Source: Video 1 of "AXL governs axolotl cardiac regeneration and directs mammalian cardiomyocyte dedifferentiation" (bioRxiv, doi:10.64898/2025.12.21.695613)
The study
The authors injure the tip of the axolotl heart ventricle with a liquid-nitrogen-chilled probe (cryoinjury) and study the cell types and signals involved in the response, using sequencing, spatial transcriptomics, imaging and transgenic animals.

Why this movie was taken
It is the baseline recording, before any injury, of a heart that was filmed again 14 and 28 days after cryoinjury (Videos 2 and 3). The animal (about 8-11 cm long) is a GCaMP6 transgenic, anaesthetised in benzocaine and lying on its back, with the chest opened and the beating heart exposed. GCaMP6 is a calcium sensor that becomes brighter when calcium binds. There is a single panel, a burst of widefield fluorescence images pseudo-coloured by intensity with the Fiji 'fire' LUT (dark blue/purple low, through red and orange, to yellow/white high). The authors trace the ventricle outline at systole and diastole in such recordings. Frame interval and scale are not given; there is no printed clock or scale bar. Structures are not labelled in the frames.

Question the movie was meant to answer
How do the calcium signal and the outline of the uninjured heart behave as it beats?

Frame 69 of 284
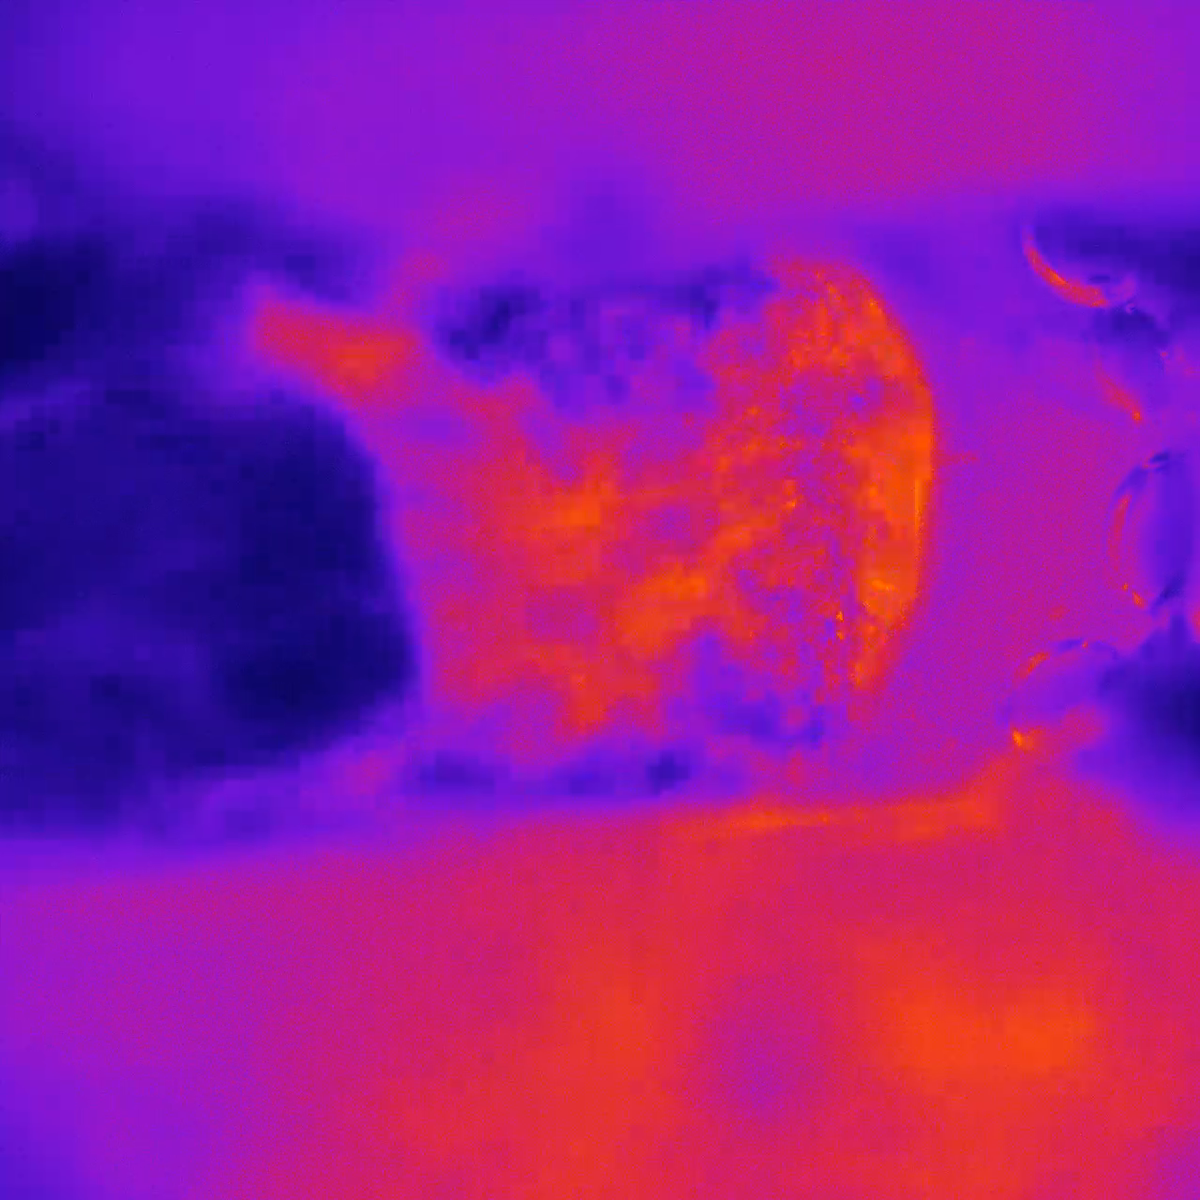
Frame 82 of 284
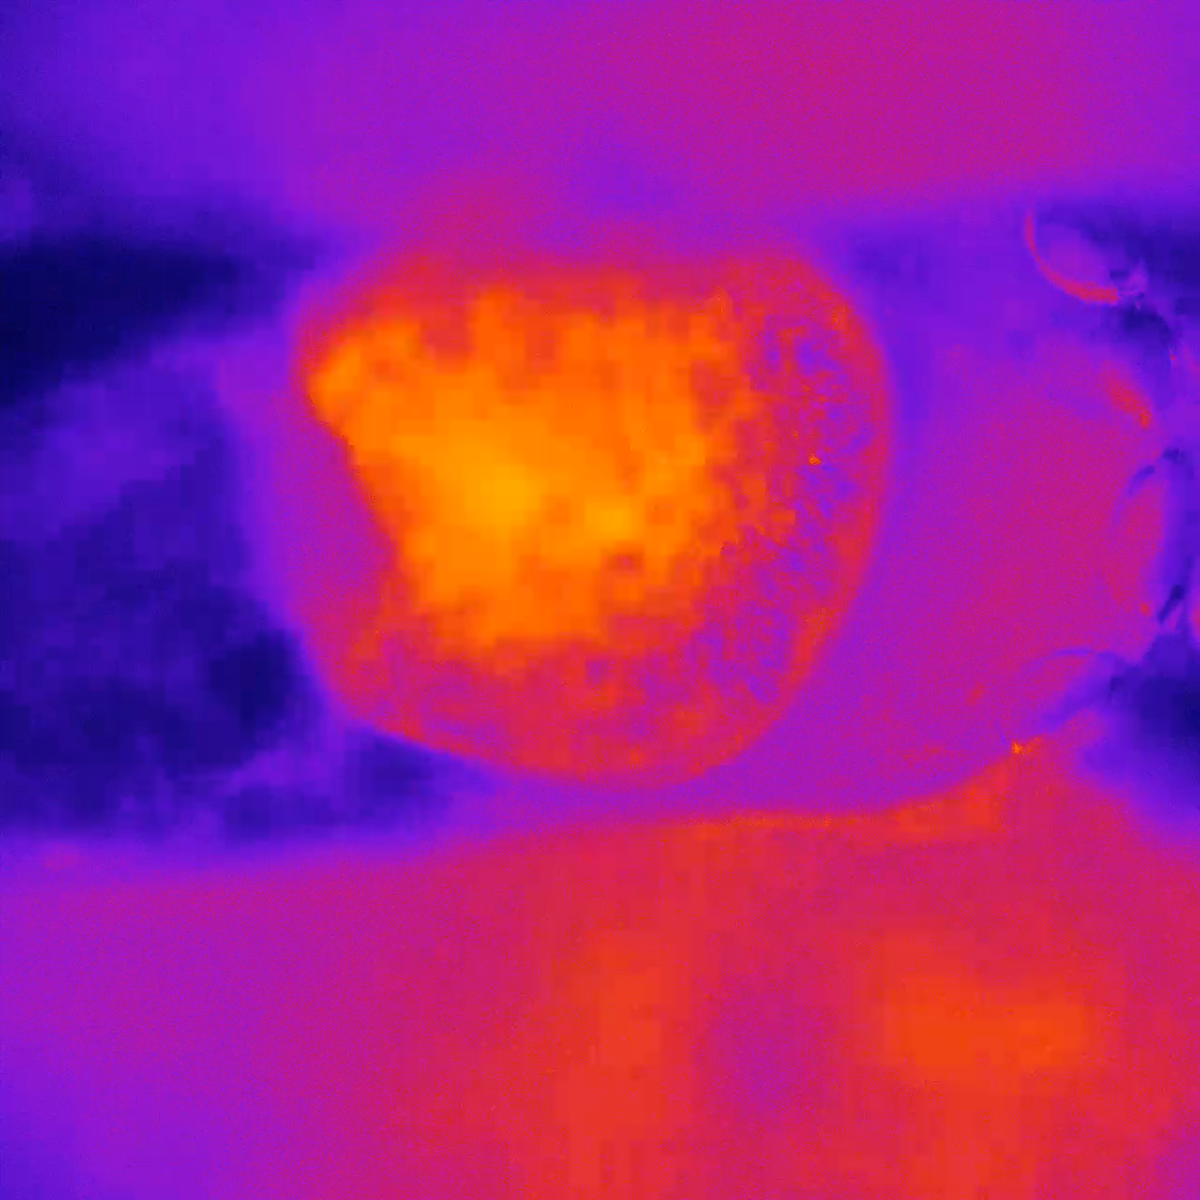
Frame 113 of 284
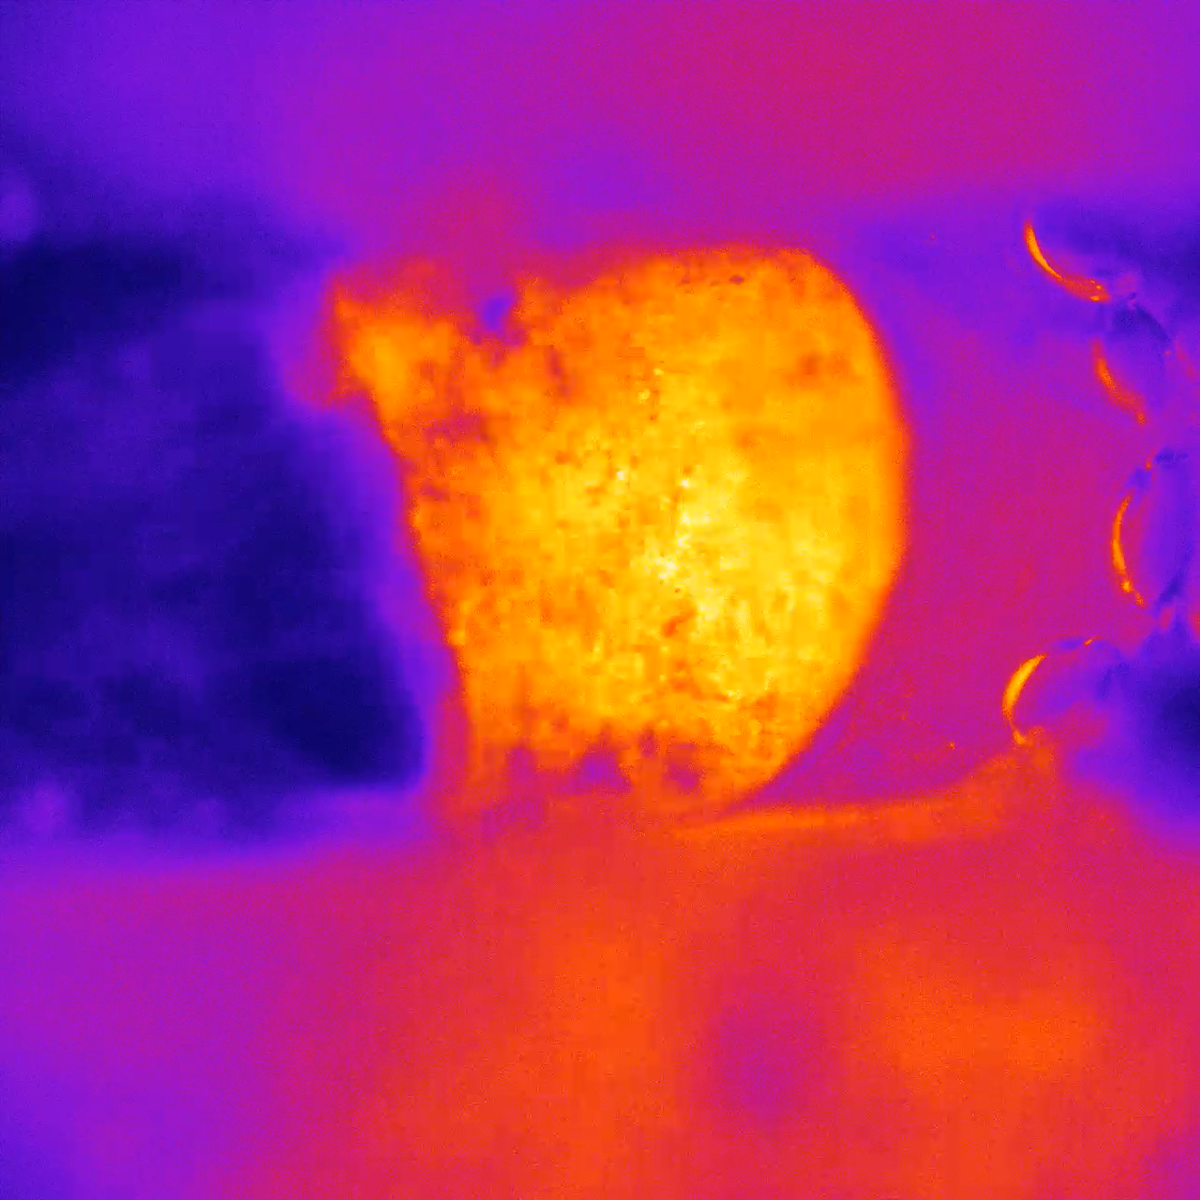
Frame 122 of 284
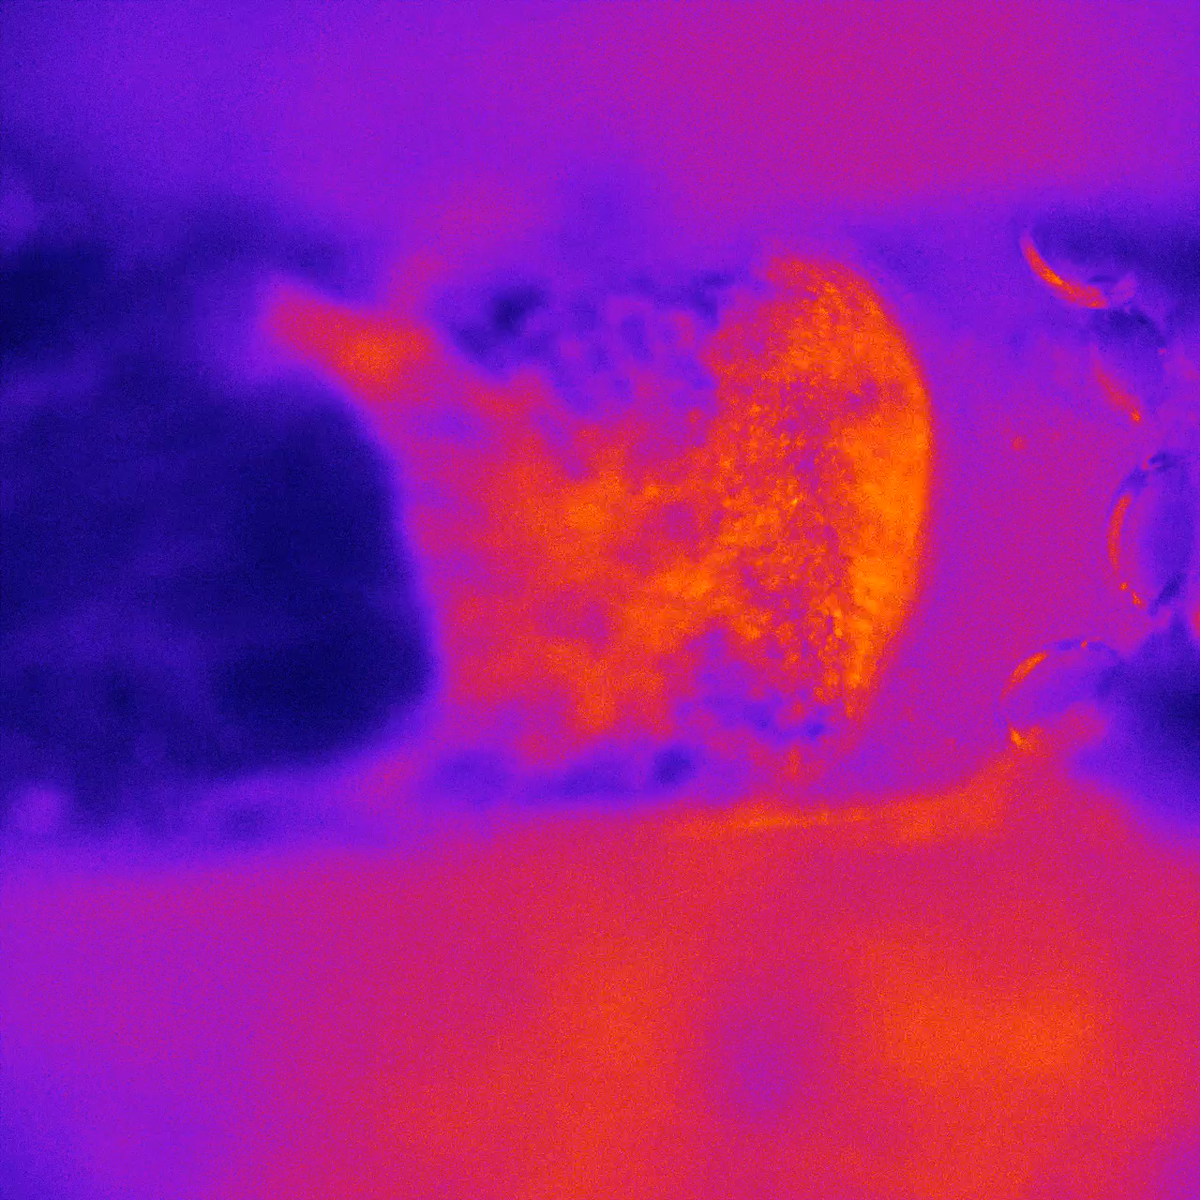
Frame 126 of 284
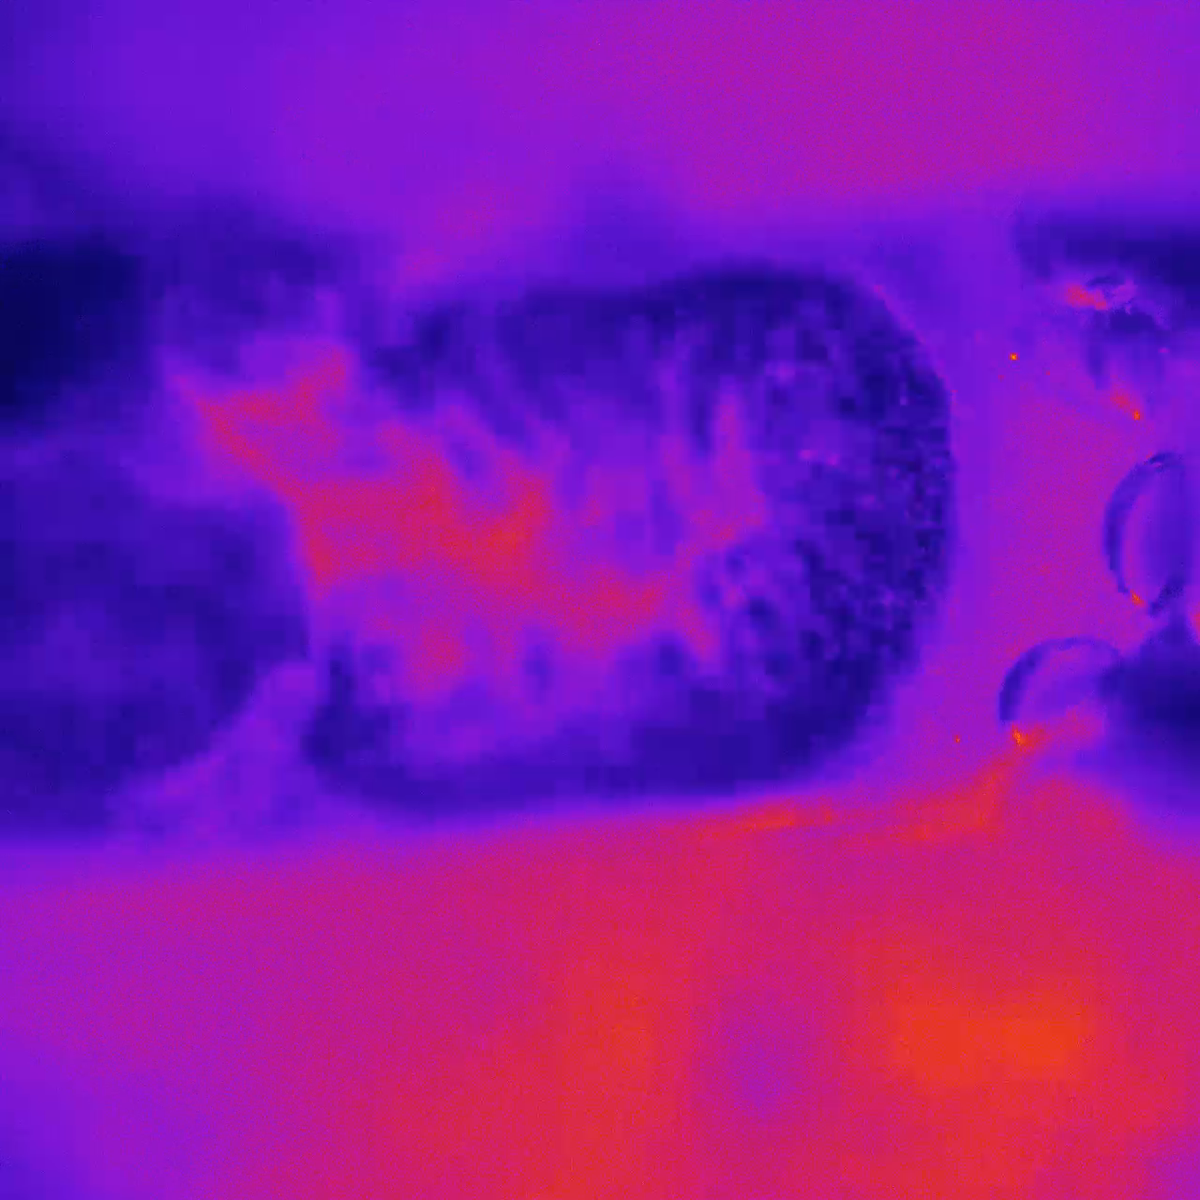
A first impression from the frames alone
A sharp, grainy dark front moves from base to apex and turns the last bright apical cap into some of the darkest muscle. Seen: an irregular but abrupt edge separates dim basal and flank muscle from a bright apical cap (12, 65, 122, 170, 227, 281). A few frames later the cap is dimmer than the neighbouring body tissue (73, 126, 234, 284). Established: gap-junction coupling usually smooths repolarisation gradients, and haemoglobin absorbs GCaMP excitation and emission. Inference: two processes probably overlap, calcium removal followed by blood entering trabecular spaces, and the edge could be a filling front. A regional difference in action potential duration or a wall fold could also give an edge.

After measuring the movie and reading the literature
Axolotl heart tip darkens last and fastest
In all six recorded relaxations of one uninjured axolotl heart carrying a calcium-sensing glow, the tip of the pumping chamber stayed bright longest and then went dark in about three movie frames; refilling blood may cause part of this, but the movie cannot separate blood from falling calcium.

What cannot be tested comes first. These movies have one colour, no reflectance channel, no voltage signal and no clock, so they cannot show whether darkness means less calcium or more blood. The pattern below is seen; its cause is inferred.

In 6 of 6 recorded relaxations of this uninjured heart, base and flanks fade over many frames while the apical cap stays bright. The cap then drops from 80% to 20% of its range in about 2.7 frames, losing 42-50 display units per frame against 12-19 elsewhere. In 5 of 5 complete beats it goes from clearly brighter than base and nearby tissue (about 190 against 166 and 94) to clearly darker (32 against 69 and 69). During the drop the cap breaks into a mosaic of specks that repeats between beats. The reader's grainy edge and brightness reversal are real.

"A front moves from base to apex" needs correction. First, a jagged upper-flank boundary deepens over about eight frames while mostly drifting with the tissue. Then the cap collapses with only about a three-frame lag from base to apex.

Blood refilling is the leading account of the collapse, at about even odds. It starts close to when the dark basal bag, presumed atrium, is largest, in 6 of 6 falls; the ventricle lengthens about 1.5-fold around then (one beat measured); and the cap darkens faster than any part of the ventricle brightens, which is odd for a slow calcium sensor (H2b-GCaMP6s). The wall is spongy and blood is known to mask green fluorescence.

Several results go against it. The cap is half dark before most of the lengthening and bag emptying. The first stage occurs while the bag is still growing. Over the whole ventricle, falls are not faster than rises (23.6 against 25.8). Specks match later diastolic pits only weakly. In the day-14 movie the bag grows while the ventricle dims. A regional difference in calcium removal therefore remains a serious rival.

Grainy, beat-locked darkening recurs in 2 of 2 other movies, but the base-to-apex order in 0 of 2. At 28 days a patch beside the scar darkens first in 8 of 8 beats; an apparent re-brightening there was mostly motion. All three movies are one animal.

The paper shows only systolic and diastolic stills (Fig. 1b) and does not discuss the event in the passages found. Nearest opened work is haemodynamic occlusion in mouse cortex. What is left as new is descriptive. The modest lesson is that diastolic darkness here may not be a pure calcium reading.

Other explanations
1. Regional calcium or repolarisation boundary as main cause of the collapse (about 30%; for the stage-1 boundary about 45%). For: stage 1 precedes lengthening and bag emptying; the cap is half dark before most inflow. Against: cap fall faster than any rise, speckled break-up, level below nearby tissue. Test needed: voltage or ratiometric imaging; not possible here.
2. Stretch, thinning and wall movement as main cause (about 12%; surely contributes). For: about 1.5-fold lengthening. Against: most lengthening follows cap t50; dilution would give 1.5-2-fold dimming (inference), while the index falls about 6-fold (display offset unknown).
3. Wall fold (about 5%). For: abrupt, jagged, drifts with tissue. Against: the whole cap then darkens as a mosaic.
4. Codec, saturation or LUT artefact (about 3%). Blocky compression is visible, but the cap is unsaturated and the event repeats in 6 of 6 falls.
5. Blood moving inside the ventricle before filling, from still-contracting into early-relaxing sponge (about 45% for stage 1). Untested.

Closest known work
Nearest opened: PMC12119086 (keyword passages): haemodynamic occlusion changes activity-independent GFP signal in mouse cortex at sizes comparable to sensor signals, a recognised problem in widefield imaging. Same artefact class; brain, not heart, and no filling front. Left as new: only the descriptive pattern in one axolotl heart.
PMC6079295 (opened): GCaMP6f in beating mouse heart with vascular dye; says path length, absorption and scattering must be taken into account. Two-photon, mammal.
PMC9705478 (opened): axolotl ventricle highly trabeculated and sponge-like; ultrasound/MRI, no GCaMP.
PMC3439475 (opened): base-to-apex ACTIVATION in trabeculated ectotherm ventricles; cites frog repolarisation maps (Azarov 2007), not opened.
PMC6162483 (opened): trabeculae and gaps typically under 50 um.
PMC8771564, PMC13370694 (search results only): ratiometric imaging of beating hearts.
The search was limited to open-access titles/abstracts and ended at the limit; frog repolarisation literature was not properly covered.

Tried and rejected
First LUT inversion had residual about 25 (green offset); corrected to about 9. One moving front: rejected by edge tracking. Atrial inflow as cause of stage 1: rejected, the bag was still growing. Atrial inflow as the sole trigger of stage 2: weakened, most lengthening follows cap t50. Re-brightening beside the scar in Video 3 as blood sloshing: mostly motion (106->133 unregistered at frame 55, 106->119 registered); not used. Front specks versus later pits: correlation 0.22-0.45 at 4-5 frames or more from the cap fall (0.10-0.26 at the longest lag), best shifts often at the search limit, control 0.12-0.20: weak. Per-tile fall/rise ratios at moving edges (2-2.7 at the apex) are motion-contaminated. Fall-time maps repeat at r 0.71-0.89 within each movie, but reproducibility does not separate calcium from blood. A last literature search was refused at the limit.

